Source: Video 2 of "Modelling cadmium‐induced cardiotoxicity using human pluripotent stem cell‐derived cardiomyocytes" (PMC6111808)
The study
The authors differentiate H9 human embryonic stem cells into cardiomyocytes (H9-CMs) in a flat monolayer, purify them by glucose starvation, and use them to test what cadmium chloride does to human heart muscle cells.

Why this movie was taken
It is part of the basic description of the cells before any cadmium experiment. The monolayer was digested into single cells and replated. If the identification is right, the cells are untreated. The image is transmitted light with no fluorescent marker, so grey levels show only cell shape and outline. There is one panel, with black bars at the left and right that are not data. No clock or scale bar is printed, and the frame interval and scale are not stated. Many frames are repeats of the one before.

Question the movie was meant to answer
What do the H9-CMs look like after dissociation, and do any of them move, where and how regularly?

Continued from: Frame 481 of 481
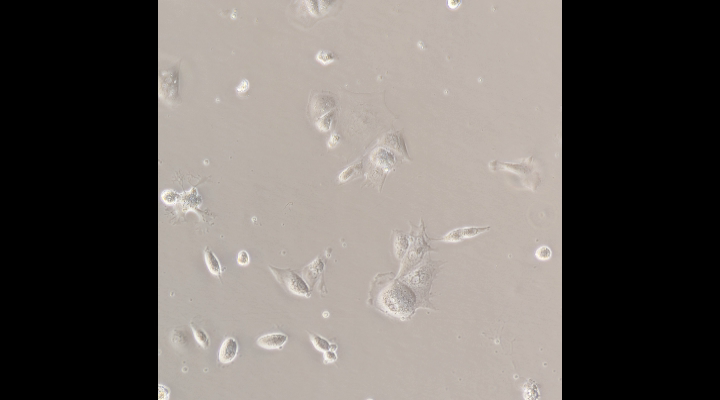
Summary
These are probably H9-CMs digested from a monolayer and replated, alone or in small groups. At frame 1 some are round, others are ovals or spindles, and a few are broadly spread. In cardiomyocytes generally, each depolarisation releases calcium, myosin shortens the cell, and calcium reuptake relaxes it. No such cycle appears: in every distinct image from frame 1 to 481 the spindle's tether, the touching pair and the ovals hold their shapes. Granules in the large domed cell jiggle, but not together. Spreading or crawling would probably be too slow for this clip.

The stillness is informative. In the study's other clips, a monolayer, digested cells and clusters beat about every 70 to 80 frames, each contraction spanning several distinct images. This clip spans six or seven such cycles. Its place among those clips suggests it is the 30 µM cadmium dose rather than untreated cells, though no label confirms this.

Time does pass. An out-of-focus ring, probably a loose cell or debris, swings in the medium by frame 18, drifts inward by 226 and overlies the waisted cell by 423. It shrinks gradually, so slow sinking is possible. From 464 to 481 it swings to and fro with a second object as the medium sloshes, while the attached cells stay put.

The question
Mostly answered for this field, but perhaps not for untreated cells. The cells are sparse and varied in shape, with some damaged (frame 1, unchanged at 481). Which are myocytes is not shown, because sarcomeres are not resolved. None beats, so there is no location or rhythm to report; only suspended objects (18, 226, 423, 464 to 481), small debris and the domed cell's granules move. Much slower or very weak beats are not excluded. If this is the 30 µM dish, loss of beating fits cadmium's known block of calcium channels and its promotion of apoptosis in other heart models (reviewed in PMC11335801), but the movie reports neither, and poor recovery from digestion could look the same. The contracting digested cells are better seen in another clip of the study, where most groups of cells beat.

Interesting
First, a very thin, broadly spread cell lies in the upper group among compact neighbours (frames 1 to 481). A similar thin cell in the study's beating digested clip stays still while nearby clusters beat, which leans toward a non-myocyte that survived glucose starvation. Confidence is low. Staining for cardiac troponin T, alpha-actinin and a fibroblast marker would test this.

Second, a flattened cell beside the large domed cell contains two rounded profiles (frame 12), and the domed cell seems to contain two as well. They might be two nuclei, from division without cytokinesis or from fusion, or other internal structures. Confidence is low. DNA and membrane staining would separate these.

Third, granules jiggle in the domed cell while its outline stays fixed, so its cytoplasm is still fluid although the cell does not beat. Whether it is a healthy resting myocyte, an injured one or a non-myocyte is open. Calcium imaging with electrical pacing, a viability dye and washout of any cadmium would distinguish failed pacing, blocked calcium entry and death.

